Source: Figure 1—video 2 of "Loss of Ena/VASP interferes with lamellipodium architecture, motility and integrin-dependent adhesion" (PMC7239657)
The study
The authors use CRISPR/Cas9 to remove the three Ena/VASP family members (Evl, VASP and Mena), proteins that promote actin filament elongation, from mouse cell lines, and test what they do in cell protrusion, migration and adhesion.

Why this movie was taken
It is part of a 3D invasion assay. B16-F1 mouse melanoma cells were grown to confluence in a culture insert, the insert was removed, and the cells were overlaid with Matrigel (4.5 mg/mL), which was left to set before filming. Left panel: wild-type B16-F1. Right panel: EVM-KO, a B16-F1 clone lacking Evl, VASP and Mena. At the start, the cell sheet fills the lower part of each panel and the cell-free area is above. Phase contrast, 10x objective; no fluorescent marker. The clock (h:min) runs from 00:00 to 40:00, about 10 min per frame if evenly spaced. Scale bar 100 µm.

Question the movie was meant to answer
How do cells with and without Ena/VASP proteins behave at the edge of the sheet when confined beneath Matrigel, and how far do they advance?

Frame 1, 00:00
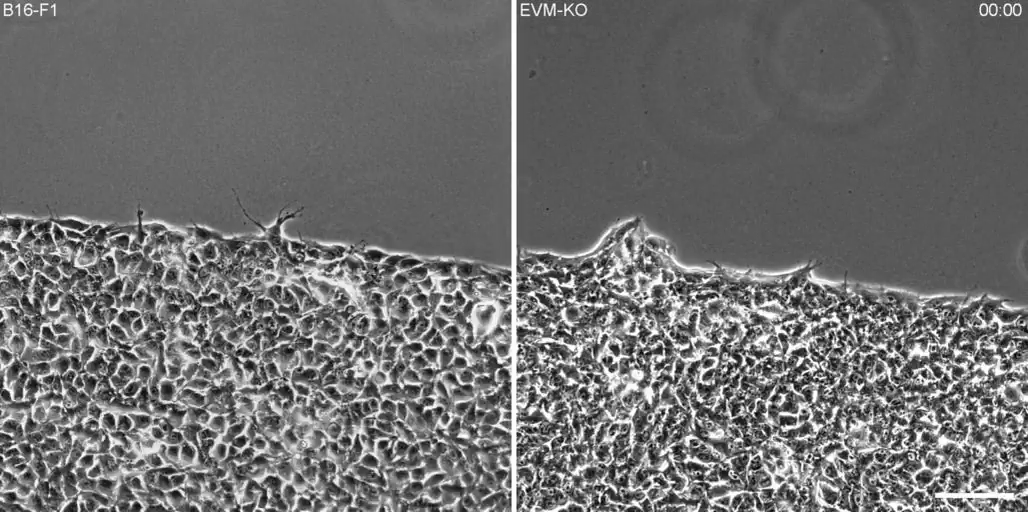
Two confluent sheets of mouse melanoma cells are about to invade a space filled with Matrigel, a laminin- and collagen IV-rich gel that resembles basement membrane. To advance, the edge cells must push protrusions into or beneath the gel, grip matrix or substrate through integrins, and pull their bodies forward by actomyosin contraction, perhaps also loosening the gel with proteases. From other work, Arp2/3 complex builds the branched actin network of B16-F1 lamellipodia, while Ena/VASP proteins elongate filaments at the lamellipodium edge and filopodial tips and also act at focal adhesions. Comparing wild-type with EVM-KO cells asks how much confined invasion depends on that activity when other elongators, such as formins, remain.

Both sheets are still compact, with no cells in the gel ahead. The insert wall has left nearly straight margins, apart from a mound of EVM-KO cells bulging forward, probably a seeding or insert-removal irregularity. A few edge cells in both sheets already extend thin, spiky processes, the longest and most branched in the wild type, so losing Ena/VASP does not abolish protrusion; too few are present to compare. The EVM-KO interior looks more crowded and uneven, which could reflect packing or focus rather than genotype.

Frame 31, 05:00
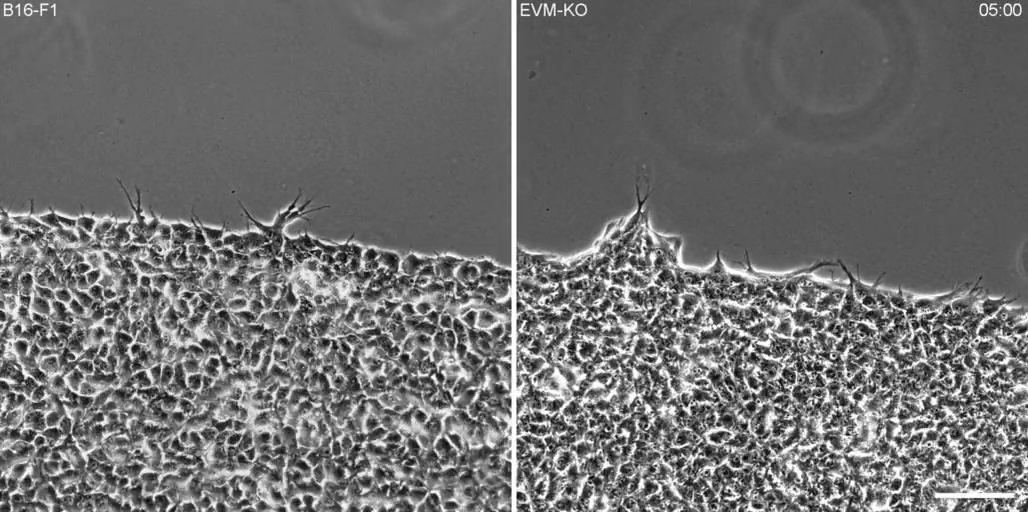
Edge cells of both genotypes are probing the gel, but the sheets have hardly begun to invade. Over five hours the margins stay almost where they were, and no cell body has left either sheet. In the wild type, a short spike grows into a longer, forked process and its neighbour keeps its branched arms in nearly the same place, so these processes persist without yet pulling their cells forward. Inside the sheet, cells keep changing shape and position, so general immobility does not explain the stalled edge; gel resistance and slow matrix loosening are likelier limits.

The EVM-KO mound has drawn to a point and extended a forked process roughly 50 µm long, while more small spikes appear along its margin. Cells without Ena/VASP can therefore build long, branched processes, so the early wild-type lead no longer holds. Formin-assembled actin, perhaps with microtubule support, could sustain them. The mound is a single irregular site, so its progress says little about genotype.

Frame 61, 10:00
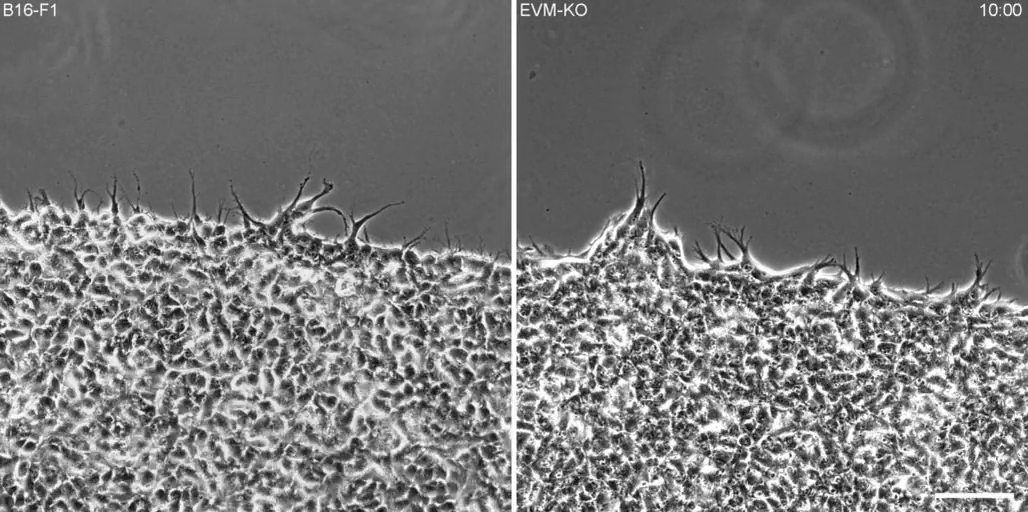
More edge cells of both genotypes are now reaching into the gel, but the sheets still advance only about 10 µm and no cell has detached. In the wild type, long, slender processes accumulate along much of the margin. Beside the branched cluster, a cell grows a stout, forked arm, and the cluster's own arms thicken and lengthen, perhaps as more cytoplasm and cytoskeleton enter them. Away from the cluster, the forked process built in the first five hours collapses within about an hour, and by 06:50 its site has rebuilt a fork while neighbours put out new processes. This suggests repeated probing, with some processes stabilised, probably by integrin adhesion.

EVM-KO cells also form new processes, mainly in groups beside the mound and farther along the edge, with smoother stretches between them. One arm of the mound's fork lengthens by roughly 25 µm by about 07:00, then stops and thickens while the other arm thins and loses ground. Probing followed by selection of one arm therefore does not need Ena/VASP. The patchier distribution could reflect genotype or the uneven starting edge.

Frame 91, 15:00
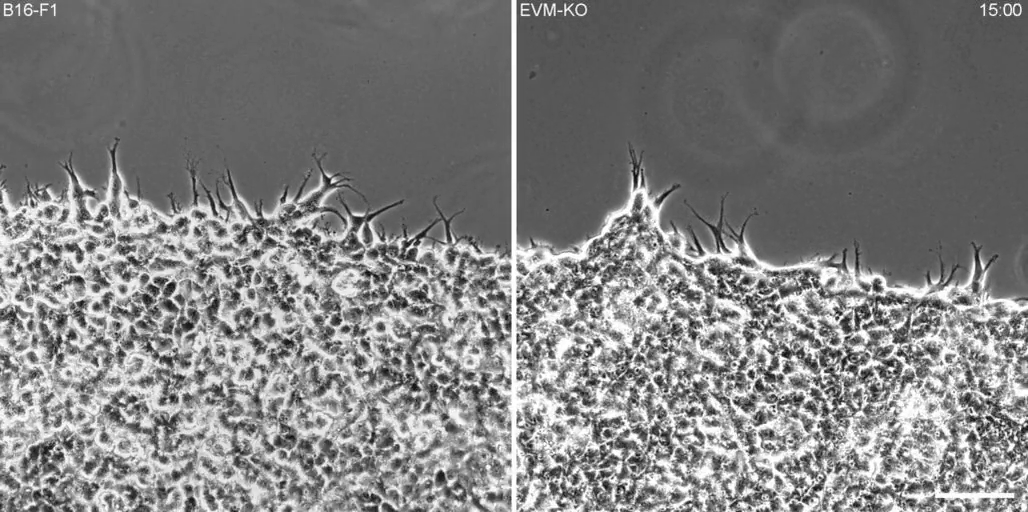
Edge cells are starting to turn probing processes into advance, though each sheet still moves as an attached front and no cell has separated. In the wild type, the tallest process toward one end of the margin gains roughly 50 µm, and thick, bright-edged cytoplasm fills its base, so the cell body is probably being drawn in behind the tip. Adhesion at the front with actomyosin contraction behind could do this, perhaps along a path the process has loosened. Beside it, a second cell builds a similar broad-based arm, while the older branched cluster extends and withdraws fine arms from its tip.

EVM-KO cells show the same sequence at fewer sites: the mound's peak moves forward with several fine spikes at its tip, and the neighbouring group lengthens by about 30 µm and forks. Long stretches between groups stay smooth. The wild-type front now averages about 40 µm of advance since the start against about 25 µm in EVM-KO. Ena/VASP proteins are thus not essential for starting this advance, but their loss may slow it; the uneven edge and single field leave that open. Wild-type interior cells look rounder, from crowding or a focus change.

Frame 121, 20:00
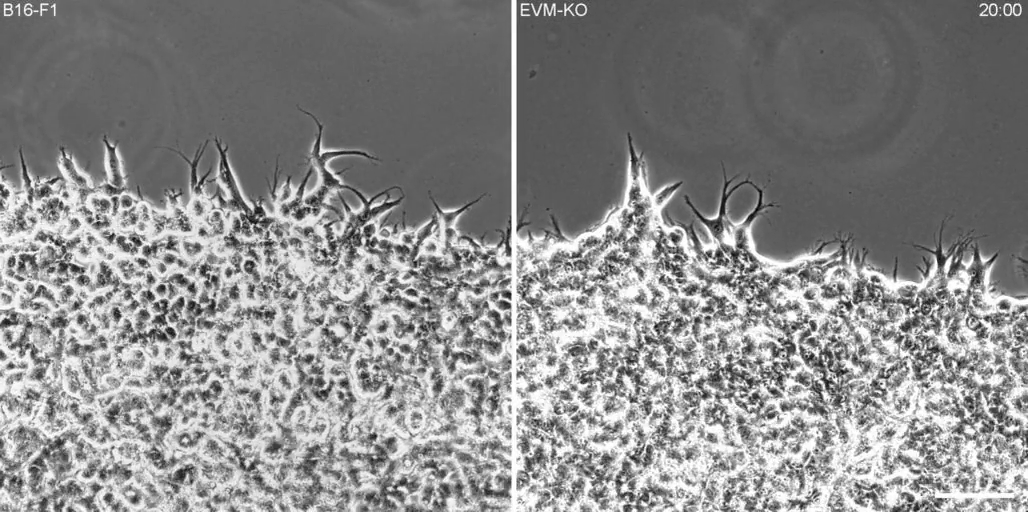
Leading cells now move their bodies into the processes they built earlier, while the sheet margins follow more slowly, by roughly 15–20 µm on average. In the wild type, the process near one end of the margin gains almost no length but fills into a stout, blunt column. The forked cell at the other end likewise thickens its stem while its arms stay spread. This supports the idea that anchored tips let contraction draw the body forward. Tip growth is faster elsewhere: the central branched cell lengthens by roughly 55 µm, mostly by 18:20, and sends a long arm sideways, perhaps along a softer path.

At the EVM-KO mound, the several tip spikes give way to one tapered point that gains only about 10–15 µm. Its neighbours extend roughly 40–45 µm, and two of their arms meet to close a loop by 18:20, so long processes can still form without Ena/VASP. New spikes beside the mound and at the far group reduce the patchiness, although one smooth stretch remains. The wild-type front is still ahead, at about 60 µm of total advance against about 40 µm, and stays ahead when the mound is left out, so the early EVM-KO lag is not produced by that one site. No cell has visibly detached from either sheet.

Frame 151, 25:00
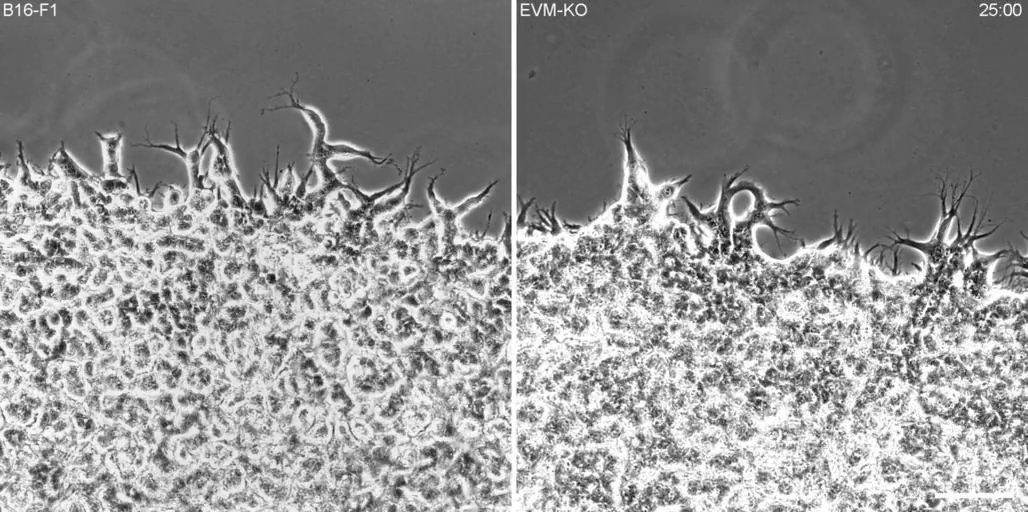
Cell bodies are filling the processes of both genotypes, then new fine branches form at some tips, suggesting a cycle of probing, anchoring and body transfer. In the wild type, the central leader's thin front arm becomes a thick, bright-edged neck. Fine branches sprout from its tip by about 22:30, and the farthest reaches roughly 40 µm beyond the tip's 20:00 position, about half of it in the last hour. A branched neighbour also thickens its stem without much tip advance, while the blunt column near one end stays almost stalled, so filling does not guarantee further progress.

EVM-KO cells thicken the looped arms and extend spiky branches sideways and back toward the sheet, perhaps following softer gel. The far group gains about 60 µm as cytoplasm fills its base, and the mound's tip sprouts fine spikes late. Tip branching therefore does not require Ena/VASP; formins or Arp2/3 could support it. Spikes now enter the smooth stretch beside the far group, weakening patchiness as a genotype effect. The EVM-KO front gains about 30 µm, slightly more than the wild type, and so begins to narrow its lag. Leaders remain connected to both sheets.

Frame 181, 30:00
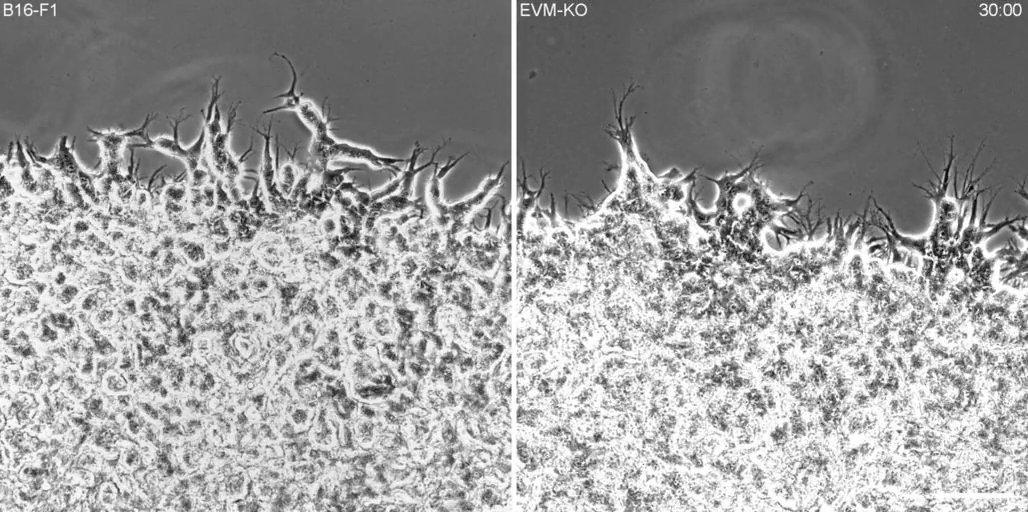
Leaders of both genotypes are becoming thicker extensions of their sheets, as cell bodies fill the stalks while fine processes keep probing ahead. In the wild type, granular cytoplasm reaches almost to the end of the central leader's neck, and its branched tip becomes a curved process about 30 µm farther out. The stalled blunt column resumes activity sideways, spreading arms toward the branched cluster; contact with a neighbour or easier gel there could guide them. The filled wild-type front makes its largest step so far, about 40 µm, as bodies close in behind these leaders.

The EVM-KO mound's tip gains roughly 40 µm with thin branches, and the far group advances similarly while several rounded, granular bodies, probably separate cells, crowd into its stalk. Followers may be using a path the leaders opened. Cytoplasm also closes in around the loop, narrowing its opening. Spikes now line much of the stretch between these groups, so the earlier patchiness was largely delayed onset. The EVM-KO front still averages about 20 µm less total advance than the wild type; whether the delay comes from Ena/VASP loss or this margin remains open. No leader has detached.

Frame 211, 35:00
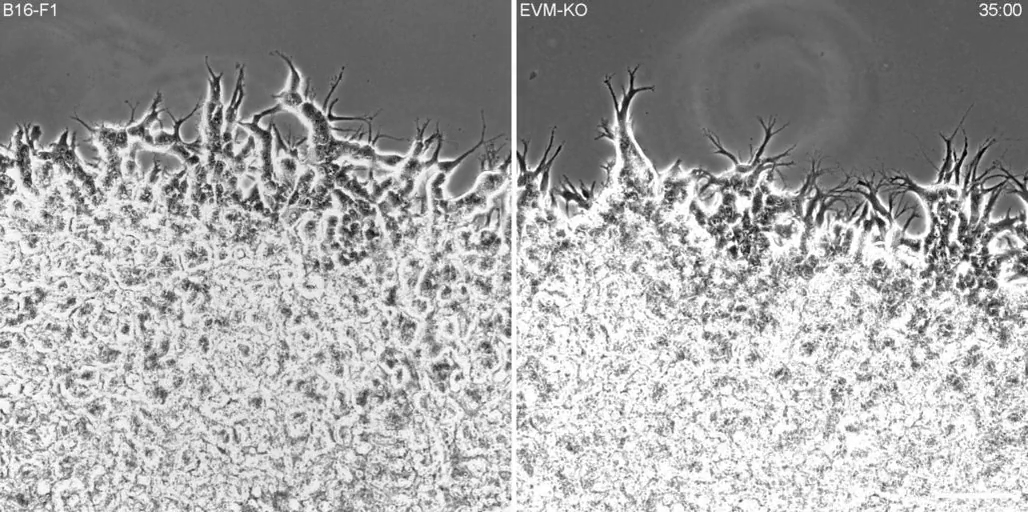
Both sheets are now consolidating their front: new leaders and side arms fill the spaces between established ones, while most of the farthest tips gain less. In the wild type, the central leader's neck thickens, but its curved tip comes away after about 33:20, leaving a small fragment in the gel. The process shortens by roughly 30 µm to a blunt end at 34:20, then regrows to the fragment by 35:00. The tip was probably gripping the gel firmly enough to tear under tension, and a well-filled body can quickly re-extend. A new process grows beside it, the branched cluster extends as two parallel columns, and the blunt column's sideways arms fill into a thick bridge.

EVM-KO cells make the clearest change in the late-starting stretch: short spikes lengthen into branched processes that arch toward the far group, nearly enclosing a gap. Neighbour contact or softened gel could steer them. The middle group gains about 45 µm, the mound roughly 20–25 µm with a widely forked tip. Granular bodies become distinct farther back behind both EVM-KO groups, perhaps as the packed sheet loosens to feed followers, although focus could contribute. The EVM-KO front gains about 35–40 µm against about 25 µm in the wild type, so it nearly makes up its lag without Ena/VASP, still as an attached front.

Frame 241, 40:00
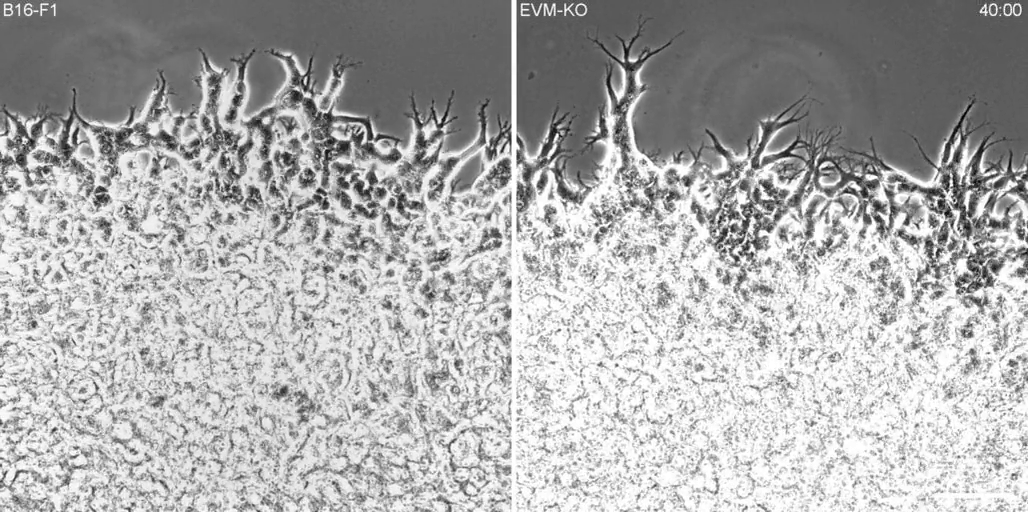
The sheets are advancing by two coupled activities: a few leaders extend while cells behind them fill the front. In the wild type, the central leader's tip gains almost nothing, but its companion and the paired columns thicken, and granular bodies now fill much of the front beneath them, closing gaps. The former blunt column sends a process roughly 30 µm forward.

The EVM-KO mound's leader makes the largest gain, about 60–65 µm at a fairly steady pace, filling its stalk behind a widely forked tip. The late-starting stretch pushes its canopy of branches about 35 µm forward, the middle group gains about 25 µm and the far group little. Arching cells enclose the gap beside the far group by about 37:30, then it shrinks as neighbouring cell bodies close in.

The two fronts end level, each averaging roughly 165 µm from its starting margin, so the EVM-KO delay has been made up. Distinct bodies behind both fronts make follower recruitment probable without Ena/VASP. EVM-KO tips look more finely branched, but one field and an unequal starting edge cannot establish a speed or shape difference. Ena/VASP is dispensable for sustained attached advance here; no leader has detached.

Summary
The edge cells invade by repeated probing, anchoring and body transfer. Thin processes enter the gel, some persist, probably held by integrins, and cell bodies then fill them, probably drawn by actomyosin contraction. At 00:00 both sheets had compact margins, with a pre-existing mound in EVM-KO. Through 10:00 both mainly built spikes and forked processes, some of which retracted, and their margins advanced less than about 20 µm. From about 15:00 to 25:00 selected processes filled with cytoplasm; at 20:00 the wild type had stout columns and a long central leader, and EVM-KO had looped arms and a pointed mound. By 30:00 granular bodies filled stalks in both, and new branches tipped several leaders. From 30:00 to 40:00 the wild-type leader tore back, regrew and gained almost nothing net while neighbouring columns thickened, whereas the EVM-KO mound's leader gained about 85 µm. The wild-type front led through the middle of the movie, and EVM-KO caught up late. By 40:00 distinct cell bodies packed behind both fronts. I saw no cell detach, so both sheets invaded as attached, multicellular fronts.

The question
Largely answered for this field. Both genotypes invade as attached fronts with branched leaders and filling followers (20:00, 30:00, 40:00). Comparing 00:00 with 40:00, the farthest wild-type tips advance roughly 230–240 µm from the local margin and the farthest EVM-KO tips roughly 220–260 µm, including at the far group, away from the mound. The more filled front behind them advances about 165 µm on average in each. The routes differ: mean front advance is about 40 µm in wild type against 25 µm in EVM-KO at 15:00, 60 against 40 at 20:00 and 115 against 95 at 30:00, before the two converge. The mid-movie lag remains, though smaller by 30:00, when the mound is left out. Ena/VASP is therefore not required for invasion under Matrigel over 40 hours, but its loss may delay the start. In the companion 2D movie on laminin, EVM-KO migration is impaired, so the final distance here is less affected than 2D movement might suggest. One field per genotype, one clone and unequal starting edges cannot show whether the lag is caused by the loss.

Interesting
1. EVM-KO tips look more finely branched late, while several wild-type leaders become blunt columns (30:00, 40:00). Without Ena/VASP, formins or Arp2/3 may dominate, or weaker adhesion may prolong probing. A delayed front could also simply be at an earlier, spikier stage, as wild-type cells were at 10:00. In other work, EVM-KO B16-F1 cells virtually lack microspikes yet can still form filopodia when capping protein is removed, with FMNL3 and myosin-X contributing (PMC10047565). Those filopodia were about 2 µm long, so the processes here, tens of micrometres long, are probably larger cell extensions. Confidence is low to moderate. Count branches blind at matched advance across clones, re-express each family member, and inhibit formins or Arp2/3.

2. Invasion starts after a long lag, then bodies fill the stalks. Leaders may need to loosen the gel before followers can enter. The sequence is clear, but its cause is uncertain. Label nuclei and matrix, inhibit proteases or myosin II, and ablate leaders. Perturbing cadherins would test what keeps the cells together.

3. The interiors of both sheets lose distinct cell outlines as the fronts advance. Cells may proliferate and pile up, so crowding could help push the front outward. Confidence is low, because thickening or focus drift would also degrade phase contrast. Measure sheet height and nuclear number by confocal microscopy, and block division with mitomycin C.

